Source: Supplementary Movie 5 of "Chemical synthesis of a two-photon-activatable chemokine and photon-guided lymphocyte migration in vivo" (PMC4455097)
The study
The authors chemically synthesise a caged form of the human chemokine CCL5 (hCCL5), designed to be activated by two-photon light, and use it to study how T cells respond to chemokine, including the role of PI3K.

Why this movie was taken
It belongs to a pair comparing untreated mouse CD8+ T cells with cells given the PI3K inhibitor wortmannin (100 nM). The caption says these cells are untreated, but Movies 5 and 6 have identical captions, so which condition this file shows is not fully certain. The T cells were activated in vitro and sit on an ICAM-2-coated dish in medium containing hCCL5. Single panel, greyscale, apparently transmitted light; no fluorescent marker is evident. The red line marks the 720-nm uncaging light path; uncaging starts at the second minute and is then synchronised with imaging. The printed clock (h:mm:ss) runs from 0:00:00 to 0:54:25, about 11 s per frame. Scale bar 25 µm.

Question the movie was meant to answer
Do the T cells change their shape, movement or distribution when chemokine is uncaged along a line, and if so, how and when?

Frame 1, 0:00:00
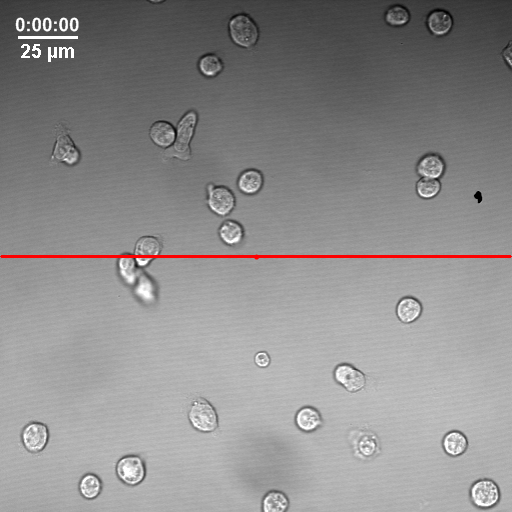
These are activated mouse CD8+ T cells resting on ICAM-2, a ligand their integrin LFA-1 can grip. Activated CD8+ cells usually carry CCR5, a receptor for CCL5. In other work, chemokine receptors signal through Gi to Rac, driving actin assembly at a leading edge; in naive T cells DOCK2 carries most of this and PI3K a smaller part (PMC8458560). Here the chemokine surrounds every cell in caged, largely silent form. Two-photon light along the line should release active CCL5 there, so the test is whether cells polarise, crawl and gather toward that source, and whether this requires PI3K. The identical captions leave the drug condition of this file uncertain.

Uncaging has not begun, so this is the baseline. Most cells are round, smooth-edged and about 13 µm across, and they lie scattered on both sides of the line, with one small cluster touching it. A few are already active: one elongated cell above the line ends in a thin, fan-like lamella, another is wedge-shaped, and a small cell below has a spread skirt. The paired movie starts with most cells already polarised, so this round baseline could reflect PI3K inhibition, or just another batch of cells.

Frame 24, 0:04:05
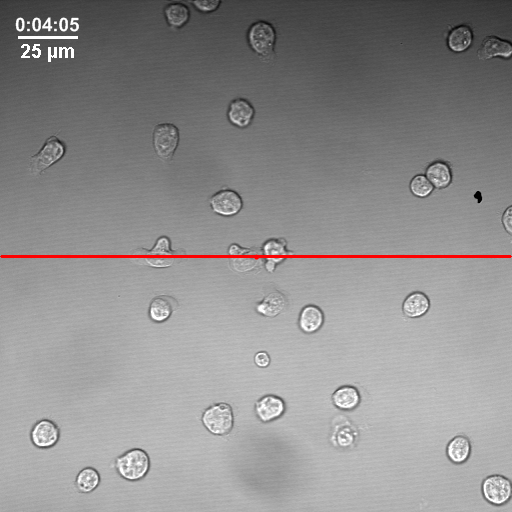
The T cells nearest the line are crawling and starting to polarise toward it, although motility began before any chemokine was released. In the first two minutes the cluster touching the line broke up, with two members leaving below it and one above. The elongated cell was already heading lamella-first toward the line. After release began, the upper cluster cell turned back and reached the line with a neighbour, and the elongated cell spread a broad lamella along it. Below, one cell travelling parallel to the line swung a protrusion toward it, and the other, after rounding up, grew a lamella on its line-facing side.

Uncaged CCL5 probably redirects Rac-driven actin assembly and strengthens LFA-1 grip there. The knobbly protrusions on one cell at the line could instead reflect contractility or light damage. Several round cells moved the same way on both sides, from before release, so weak attachment and medium flow are likelier than chemotaxis. Many distant cells stay round.

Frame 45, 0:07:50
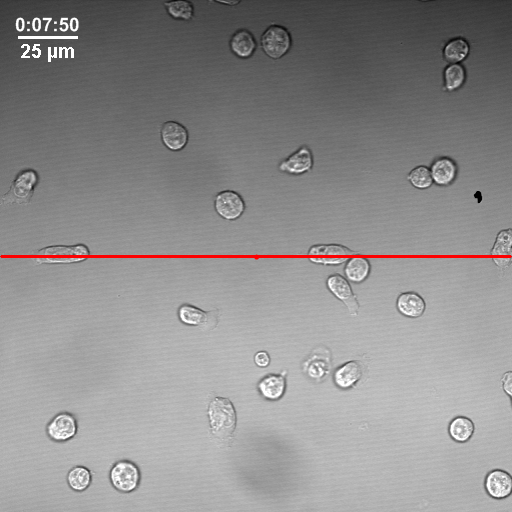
The two T cells already on the line are now tracking along it. Each has stretched into a slender, polarised crawler with a lamella in front and a compact rear, and they travel in opposite directions at roughly 10 µm/min, staying on the line. CCL5 is probably highest along this ridge and falls off to either side, which would hold a cell on the line while its own front-rear polarity sets the direction of travel. Light acting directly on the cells remains possible.

Other cells are arriving: one at the far edge reaches the line with its protrusion across it, and a small fan-shaped cell below crawls lamella-first about 30 µm toward it. A round cell also reaches the line without visible polarity, so it could be drifting.

Attraction is incomplete. The knobbly cell left the line, still changing shape, and one below runs alongside with a narrow process pointing away from it, either a new front or a trailing rear. Another lost its line-facing lamella and repolarised parallel to the line. Strong polarity in a few cells does not show that PI3K is working, because T cells treated with wortmannin polarise less but still migrate, largely through DOCK2 (PMC8458560).

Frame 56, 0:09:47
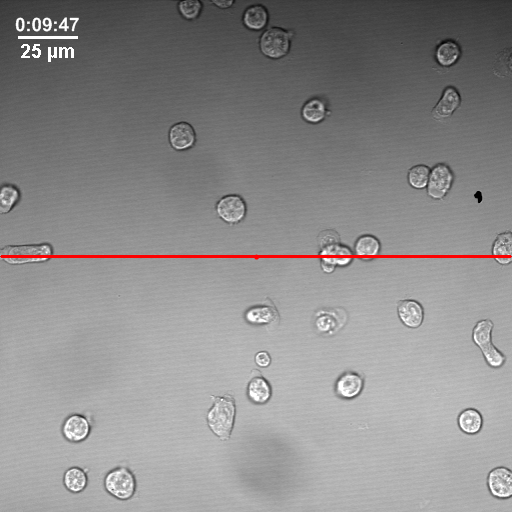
More T cells crawl toward the line, from both sides and from farther out, though only a few do so. Above, one cell leaves its round partner and crawls about 10 µm toward the line, and a member of another pair flattens and extends its line-facing side. Below, the small fan-shaped cell closes another 20 µm, and an elongated cell enters heading lineward. This could mean that CCL5 is spreading outward, but most cells at these distances stay round, and a cell entering at the edge must head inward anyway.

The cell whose process pointed away from the line withdraws it, so it was a trailing rear, and reaches the cell on the line within about a minute. That line cell has stopped and shortened, perhaps through contact or locally uniform chemokine, while the other still tracks along the ridge at 8–9 µm/min.

Responses remain mixed. The knobbly cell moves a further 20 µm away and rounds up, another travels parallel at about 14 µm/min, and a round cell crosses the line unpolarised, probably drifting.

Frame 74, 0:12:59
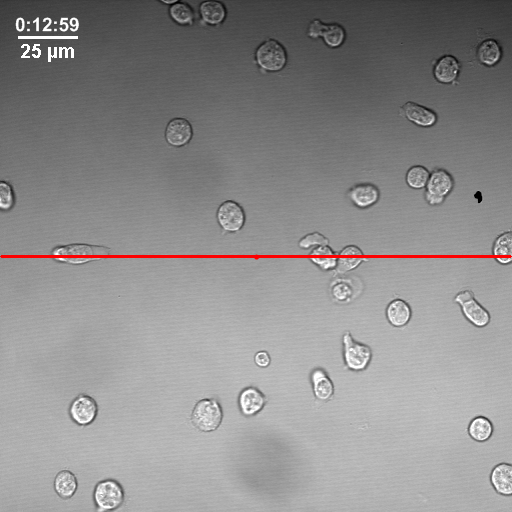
The T cells keep changing direction rather than settling into a steady inward march. The line-tracking cell at the field edge shortens, reverses its polarity and crawls back along the ridge at about 10 µm/min, with its lamella where its rear had been. CCL5 along the line probably supports motility while imposing no direction along it.

Lineward movement continues in a few cells. The small fan-shaped cell closes about 12 µm and now sits just below the cells on the line, and the elongated cell rounds up, then regrows a lineward lamella. A knobbly cell below also advances about 14 µm. At the line, one cell spreads while its neighbour pushes out large lobes, from contractility or light damage.

Others leave: the parallel traveller turns and crawls away, lamella first, at roughly 12 µm/min, and a knobbly cell above retreats over 30 µm. Another cell's line-facing protrusion collapses and reappears on its far side. With turns in every direction, random motility could explain many of them, and the chemokine's reach remains unclear.

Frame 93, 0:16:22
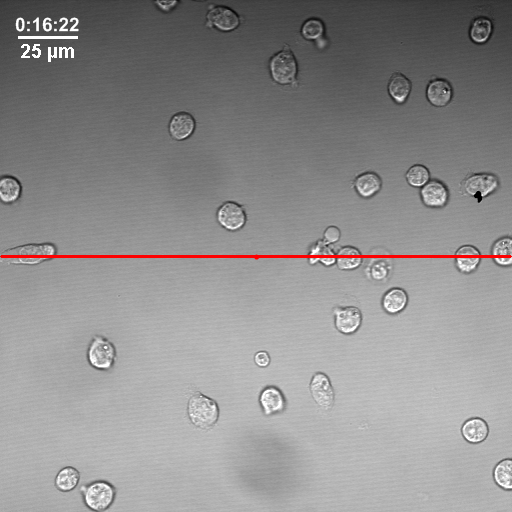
The clearest chemotaxis-like response so far comes from the elongated cell below the line. It swings its lamella around and crawls about 20 µm to the line within 1.5 minutes, spreads along it, then withdraws its rear and rounds up there. Locally released CCL5 could steer its actin-rich front and then, near the source where the signal is more uniform, remove the directional cue. The small fan-shaped cell also reaches the line with its skirt, and a more distant cell advances about 24 µm lineward, so attraction again looks plausible below.

Above, responses stay mixed: one cell briefly extends toward the line and rounds up again, while another crawls about 13 µm away. The edge-side crawler shortens and reverses a second time, staying on the line, so the ridge still sets no direction along itself.

The knobbly line cell's large lobe becomes a smooth, rounded bulge, and its body grows more irregular. This favours pressure-driven blebbing, possibly from light damage, over a productive lamella.

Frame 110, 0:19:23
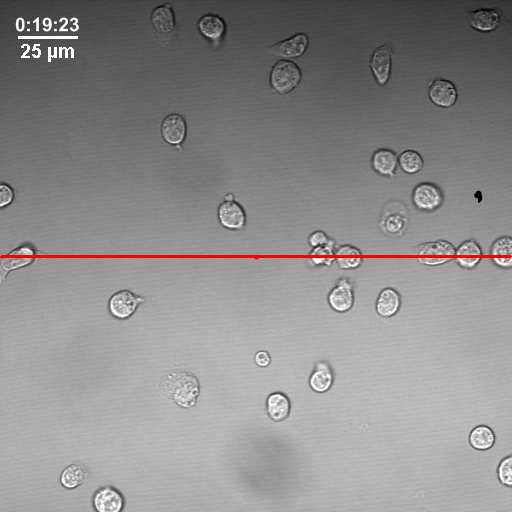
The strongest chemotaxis-like response yet comes from above the line. A spread T cell, its lamella leading, slips past its round neighbours and crawls about 28 µm to the line in two minutes (roughly 14 µm/min). On arrival it turns and stretches along the line beside a stationary cell. Locally released CCL5 could steer its actin-rich front inward, then offer no direction along the ridge.

Below, a mostly compact cell advances about 20 µm lineward and stops short, and another closes about 10 µm while repeatedly re-forming its protrusion.

The small fan-shaped cell weakens the case: skirt first, it crosses the line and carries its body about 14 µm beyond, so its earlier approach may have been persistent motility rather than chemotaxis. Two cells above move roughly 12 µm away.

At the line, the abnormal cell's bulge divides into shifting rounded lobes while its body stays in place, as expected of blebbing without productive migration.

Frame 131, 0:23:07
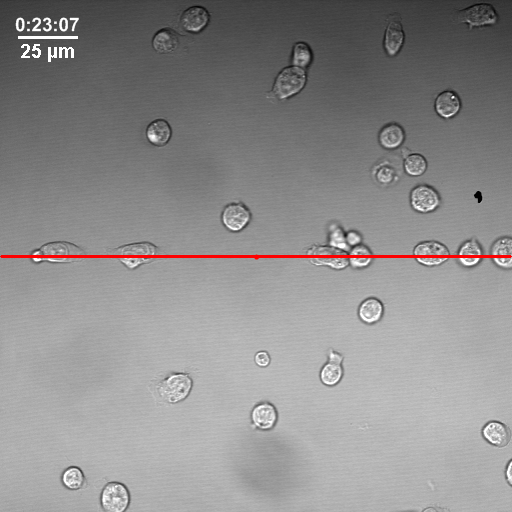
The strongest evidence for attraction now comes from two T cells within about 20 µm below the line: both turn inward, reach it, then realign along it. The one already pointing a protrusion lineward crawls about 16 µm in two minutes. The other drops its sideways protrusion, starts slowly, then elongates toward the line and covers its last 13 µm in about a minute. Local CCL5 probably stabilises actin assembly on the line-facing side, with the directional cue vanishing at the ridge.

The first arrival flattens past the blebbing cell, which is then displaced just above the line, suggesting that cell is weakly attached. The edge crawler apparently reverses again and runs along the line at about 9 µm/min, trailing a round knob.

The small fan-shaped cell continues 20 µm farther away, skirt first, supporting persistent motility over chemotaxis. Other cells retreat roughly 8–11 µm, so attraction seems local and selective.

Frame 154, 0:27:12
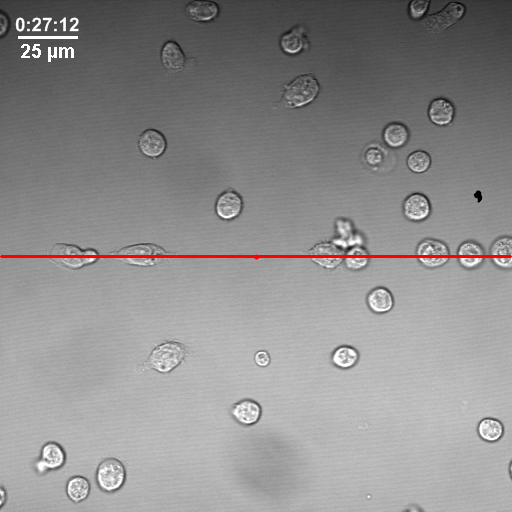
The line is now retaining T cells more clearly than it recruits them: no new cell arrives, yet those already there stay, some still motile. The edge crawler runs about 19 µm along the line, presses against the next crawler, squeezes partly over its flank, then reverses within about 40 s and heads back. Its round knob now sits on the opposite side, consistent with a rear rebuilt behind a new lamella. Contact may have triggered this reversal, while CCL5 and strengthened LFA-1 adhesion probably keep the cell near the ridge.

Farther out, directional bias is weak. Below, a spread cell creeps about 13 µm lineward and a newly entered cell advances about 20 µm, trailing a knob. Another goes 9 µm lineward behind its protrusion, then retracts it, briefly protrudes away and rounds up about 40 µm short. Above, one cell extends lineward before rounding up, whereas others leave, including the fan-shaped cell.

The blebbing cell becomes more ragged without migrating, which suggests it is dying.

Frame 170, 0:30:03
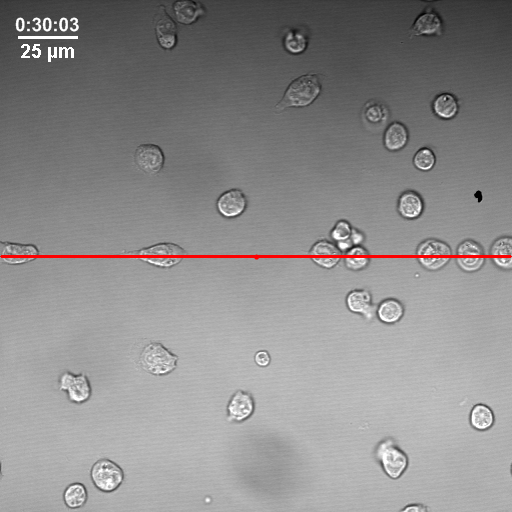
Lineward migration revives below the line, although no T cell arrives. One cell advances about 23 µm with changing shape: it retracts a sideways protrusion, rounds up, and ends with a process trailing behind it. A knobbly cell closes about 28 µm at roughly 10 µm/min, and a new cell advances about 15 µm with its protrusion toward the line. CCL5 may bias these fronts from farther out, but cells entering from the field edge must head inward anyway. A neighbour moves about 5 µm away, arguing against simple medium flow.

Above, one flattening cell sends a process toward the line, gains about 6 µm, then withdraws it. The small skirted cell, probably the one that crossed earlier, moves another 18 µm away, so it still ignores the source.

At the line the cells remain. The two crawlers separate, travelling about 20 and 9 µm in opposite directions, and the edge crawler absorbs its knob as it elongates. The blebbing cell's ragged mass resolves into rounded lobes, consistent with death.

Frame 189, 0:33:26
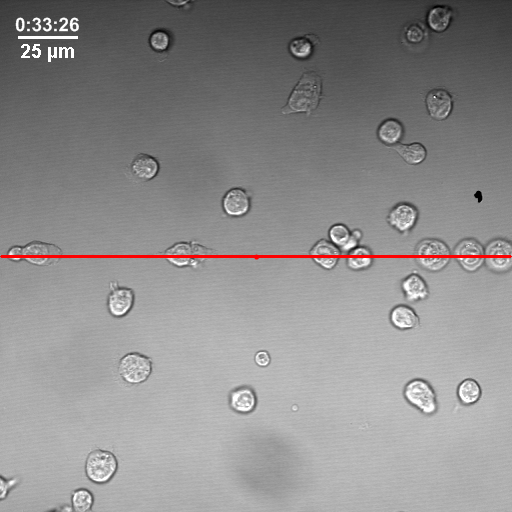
T cells below the line keep closing in, but each moves in bursts and none has yet arrived. The best case is the knobbly cell, which covers about 36 µm lineward at roughly 11 µm/min while repeatedly reshaping its protrusions, and now points a fine one at the line from about 18 µm away. A cell farther below gains about 26 µm through elongated and lobed forms, and its neighbour extends a line-facing lamella, gains about 10 µm, then rounds up. CCL5 may bias which protrusions persist, though such start-stop crawling also fits random motility.

Closer in, guidance is weaker: one cell passes its partner almost parallel to the line, gaining only 6 µm lineward. Above, one cell creeps 5 µm lineward and becomes knobbly, while the small skirted cell moves another 33 µm away, so it remains unresponsive.

Retention persists but in two forms. The edge crawler slips largely out of view, then returns behind a new front with a round knob at the rear, and the next crawler advances about 8 µm. The three far-side residents, in contrast, sit motionless and now show a pale, smooth outer ring around a smaller dense body, which suggests swelling rather than active adhesion.

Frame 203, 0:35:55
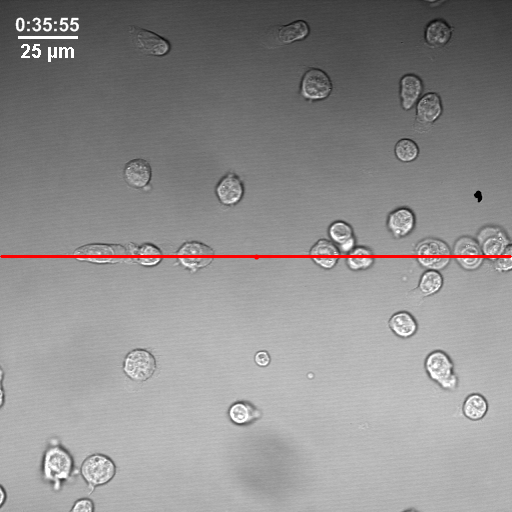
The knobbly T cell below the line completes its approach, the longest sustained lineward crawl lately and a good chemotaxis candidate. It reaches the line in about 100 s, folding a sideways process back into its body, then edges just past and settles on it between the two crawlers. CCL5 probably favours line-facing actin assembly, with the cue flattening at the ridge.

The edge crawler absorbs its knob and runs about 26 µm along the line (roughly 10 µm/min) until it touches the newcomer. At the far edge another cell enters along the line, and a resident there, now pale and swollen, shifts about 5 µm off it, probably pushed. The blebbing cell loses a side lobe and rounds up without moving, so it still shows no productive migration.

Elsewhere guidance is poor. One cell below gains 12 µm, briefly protruding lineward, while two neighbours slip 3–7 µm away and the cell nearest the line stalls. Above, two distant cells elongate without facing the line, another crawls 17 µm away, and the small skirted cell leaves the field.

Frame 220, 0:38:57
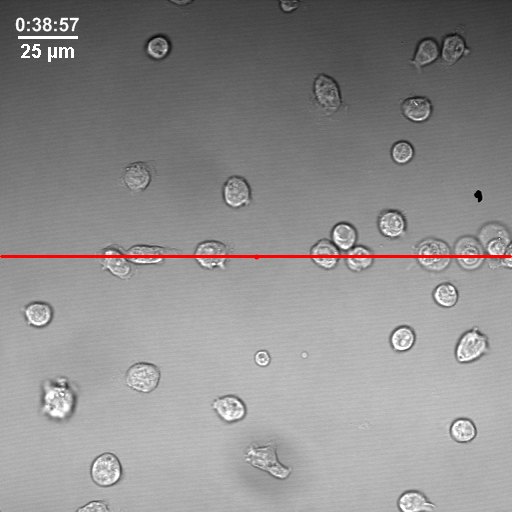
T cells below the line still supply the lineward movement, but none reaches it. The edge-entering cell covers about 29 µm in 2.5 minutes, protrusion lineward at first, then rounds up roughly 24 µm short. A knobbly cell advances about 27 µm without stable polarity, and a newcomer crawls in about 21 µm, broad front ahead and narrow rear behind. CCL5 may bias these fronts, although entry from the edge favours inward headings. Three rounder cells nearby slip 5–10 µm away. Above, one cell crawls about 16 µm away, trailing a tail, and another's protrusion comes and goes without net advance.

At the line, the edge crawler stalls against the newcomer, shortens and swings its body below the line, while the newcomer stretches along it, so contact probably redirects both. The next crawler advances about 7 µm. The far-side residents barely move: each is a small dense body inside a pale, smooth, circular blister with no ruffles, which fits membrane swelling after damage better than LFA-1-dependent spreading. The former blebbing cell is now one smooth, still sphere. Retention of such cells says little about chemokine.

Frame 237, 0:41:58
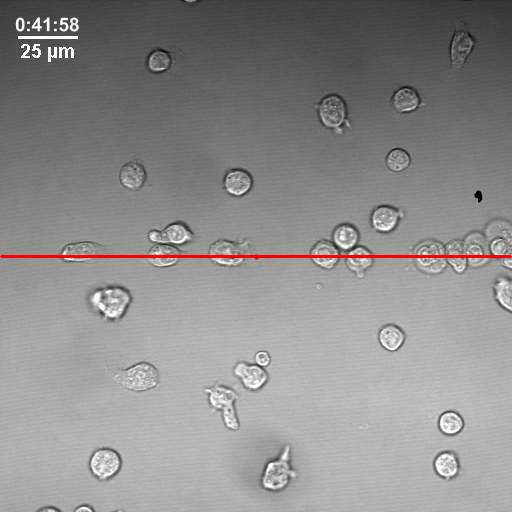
Recruitment from below resumes, and two T cells reach the line. The cell that had rounded up 24 µm short was only pausing: it crawls in at about 10 µm/min, sends a thin process ahead for the last stretch, then stretches along the line within half a minute. A rounder cell elongates, covers about 16 µm and wedges itself between two far-side residents. Both fit CCL5 stabilising line-facing actin assembly, with the cue flattening at the ridge.

Behind them, the knobbly cell advances about 41 µm, still reshaping constantly, and the newcomer gains 23 µm, its branched front leading a narrow rear. Two others close 13–22 µm.

Above the line, two cells gain only 6–8 µm, while one leaves its partner and crawls out of the field. A symmetric source should attract from both sides, so this asymmetry keeps guidance uncertain.

The edge crawler reverses at its contact and slides about 23 µm past the blocking cell's flank, rebuilding a round rear knob. It now sits slightly off the line, suggesting crowding can override the ridge.

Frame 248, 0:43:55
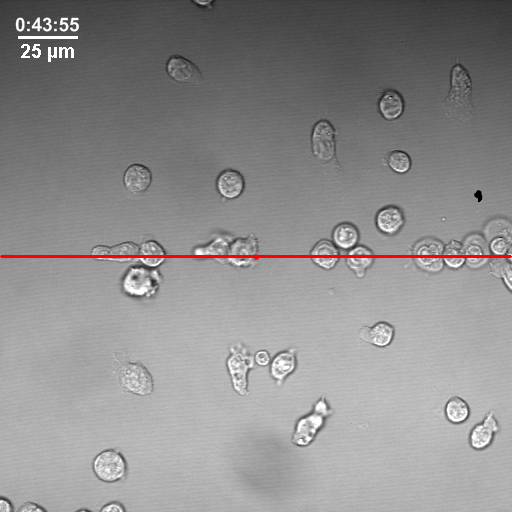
Lineward migration now appears on both sides of the line, weakening the earlier case that the response was confined below. Above, one T cell pushes a lamella toward the line, then its body follows within about a minute, gaining roughly 12 µm. A more distant one advances about 16 µm behind a broad, line-facing fan. This is the sequence expected if CCL5 directs actin assembly at the front, although other cells there stay round or move mainly sideways.

Below, the knobbly cell comes to rest against a line resident, probably halted by contact. The branched cell advances about 15 µm, narrow rear last, and a cell with a thin leading process gains about 20 µm. Others slide largely parallel to the line.

The edge crawler returns to the line about 18 µm farther along and presses against the next crawler, so crowding displaced it only briefly. Another resident crawls along the line until it meets its neighbour. These movements support retention at the ridge, but random motility could still contribute.

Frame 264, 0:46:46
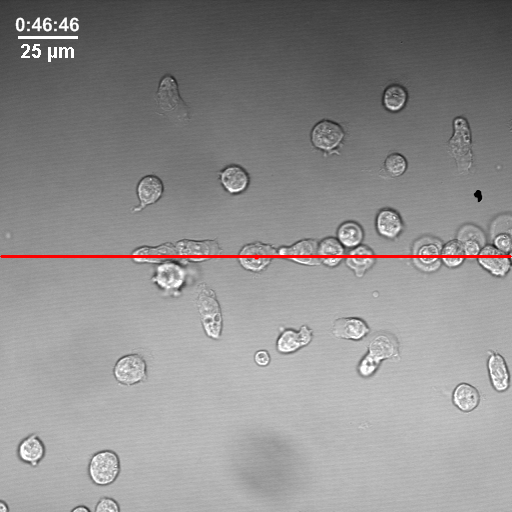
The T cells crawl toward the line on both sides, strengthening the two-sided pattern seen last time. The branched cell lingers beside a small round body, then resolves its competing protrusions into one front and advances about 25 µm in two minutes, stopping its front roughly 12 µm short. Farther below, a cell swings its lamella sideways, then lineward again, gaining about 29 µm with its bright rear trailing. Above, the fan-fronted cell gains about 22 µm, and another rounds up before regrowing a line-facing lamella. Such re-forming of fronts could reflect CCL5 biasing actin assembly, but two other cells lose their line-facing protrusions and one below moves parallel.

At the line, the edge crawler no longer reverses on contact: it climbs around its neighbour, knob behind, and regains the line beyond it, which supports retention near the ridge. Two other residents elongate and travel the same way. The knobbly cell shifts about 12 µm beside them, so contact had not halted it permanently; it may be crawling or being dragged.

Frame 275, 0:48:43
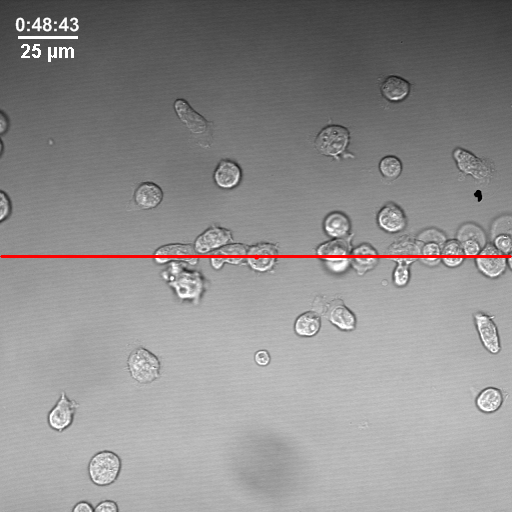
Two T cells complete lineward approaches from below, among the most sustained guided-looking movements so far. The cell with the bright trailing rear keeps its fan in front and covers about 37 µm in two minutes (roughly 19 µm/min), spreading its front across the line. The formerly branched cell crawls in, wedges between residents and realigns along the ridge, apparently shoving one of them just above it. Both fit CCL5 stabilising actin assembly at the line-facing front, with the cue flattening on arrival.

Behind them, two more cells advance about 15–17 µm with protrusions facing the line, though two others move mainly parallel. Above, the two fan-fronted cells gain about 12 and 8 µm, while another withdraws its lineward process and rounds up.

At the line, the edge crawler runs into a resident and shortens against it; a bright, out-of-focus round body appears beside it, so the resident was probably levered off the substrate and its grip was weak. The knobbly cell shifts about 6 µm while growing ragged lobes. It was already ragged far from the line, so uncaging light is unlikely to be the cause; a weak actin cortex could be, since lowering Arp2/3 makes T cells bleb (PMC7028084).

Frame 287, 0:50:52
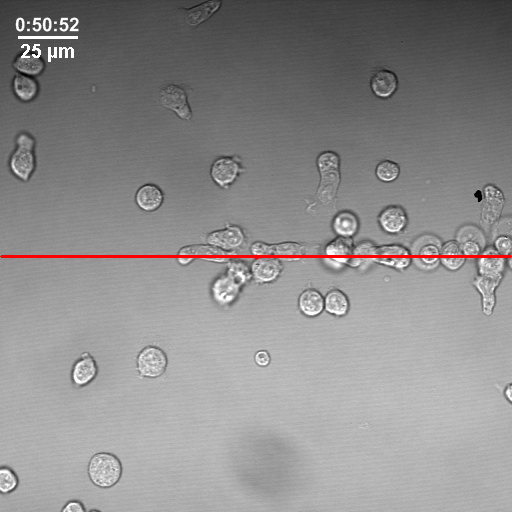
The T cells respond from above again, although one guided-looking cell reverses. A round cell pushes out a thin lamella within 45 s, then elongates behind it, its front advancing about 20 µm from roughly 40 µm away. The fan-fronted cell near the edge swings from sideways to lineward and gains about 17 µm. Local CCL5 could select these actin fronts, but the other fan-fronted cell, long lineward, lets that fan shrink, builds a new one at its former rear within about 30 s and retreats about 10 µm.

Below, an elongated cell reaches a line resident, lamella first. Two neighbours extend lineward, then retract and round up together 14 µm short. The recent bright-rear arrival withdraws its rear and realigns along the ridge.

One resident crawls about 20 µm along the line, apparently displacing its neighbour just below. The knobbly cell shifts 18 µm beside them, possibly dragged. A round pair moves over 20 µm away without clear polarity, probably drifting.

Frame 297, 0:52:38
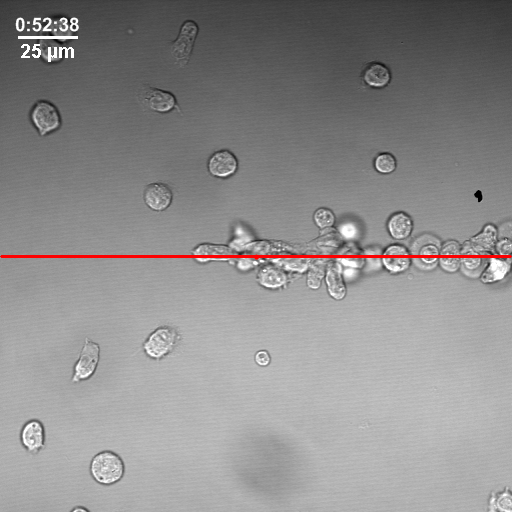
T cells converge on the line from both sides. Above, the elongated cell advances its round rear about 23 µm in 1.8 minutes (roughly 13 µm/min), lamella ahead, then spreads its front over residents. Below, the pair was only pausing: one cell forms a line-facing front and makes contact, and its partner follows about half a minute later. CCL5 probably re-established these fronts, though the first cell may have helped draw its partner in. A cell just above the line pushes a process toward it, then withdraws and rounds up.

As newcomers press in, the smooth, motionless sphere beside the line brightens and drops out of focus, so it is probably lifting off: position near the line is not proof of adhesion. A resident flattens and crawls along the line past its neighbours; the knobbly cell ends up just above it, probably dragged across. Near the far edge, the two recent arrivals shorten or round up.

Farther out, a low cell moves about 21 µm lineward, but cells above on the same side shift similarly, away from the line. Shared drift could explain both, so the strongest guidance evidence remains shape change near the source. One fan-fronted cell above turns parallel.

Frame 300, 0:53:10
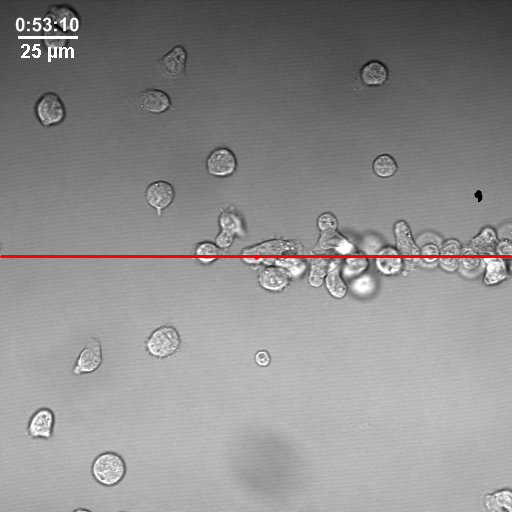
A T cell just above the line makes a clear, fast lineward move. Round a moment ago, it bulges toward the line within about 11 s, then narrows and inserts its front between two residents, advancing that front roughly 12 µm in half a minute while its rear draws in. CCL5, probably steepest close to the source, could concentrate actin assembly on the line-facing side. But this cell had stayed within about 15 µm of the line for some 17 minutes without crossing, so the gradient alone does not explain the timing; chance, contact with the crowd or more accumulated chemokine may have tipped it.

At the other end of the cluster, the leading line crawler withdraws its rear and rounds up. The knobbly cell shifts about 6 µm farther off the line, crawling or being dragged.

Farther out, one cell above pulls in its rear and its body advances lineward, while another grows a thin lineward process without its body following. A low cell gains about 6 µm as one above retreats 4 µm in the same direction, but nearby round cells stay put, so any shared drift is not uniform.

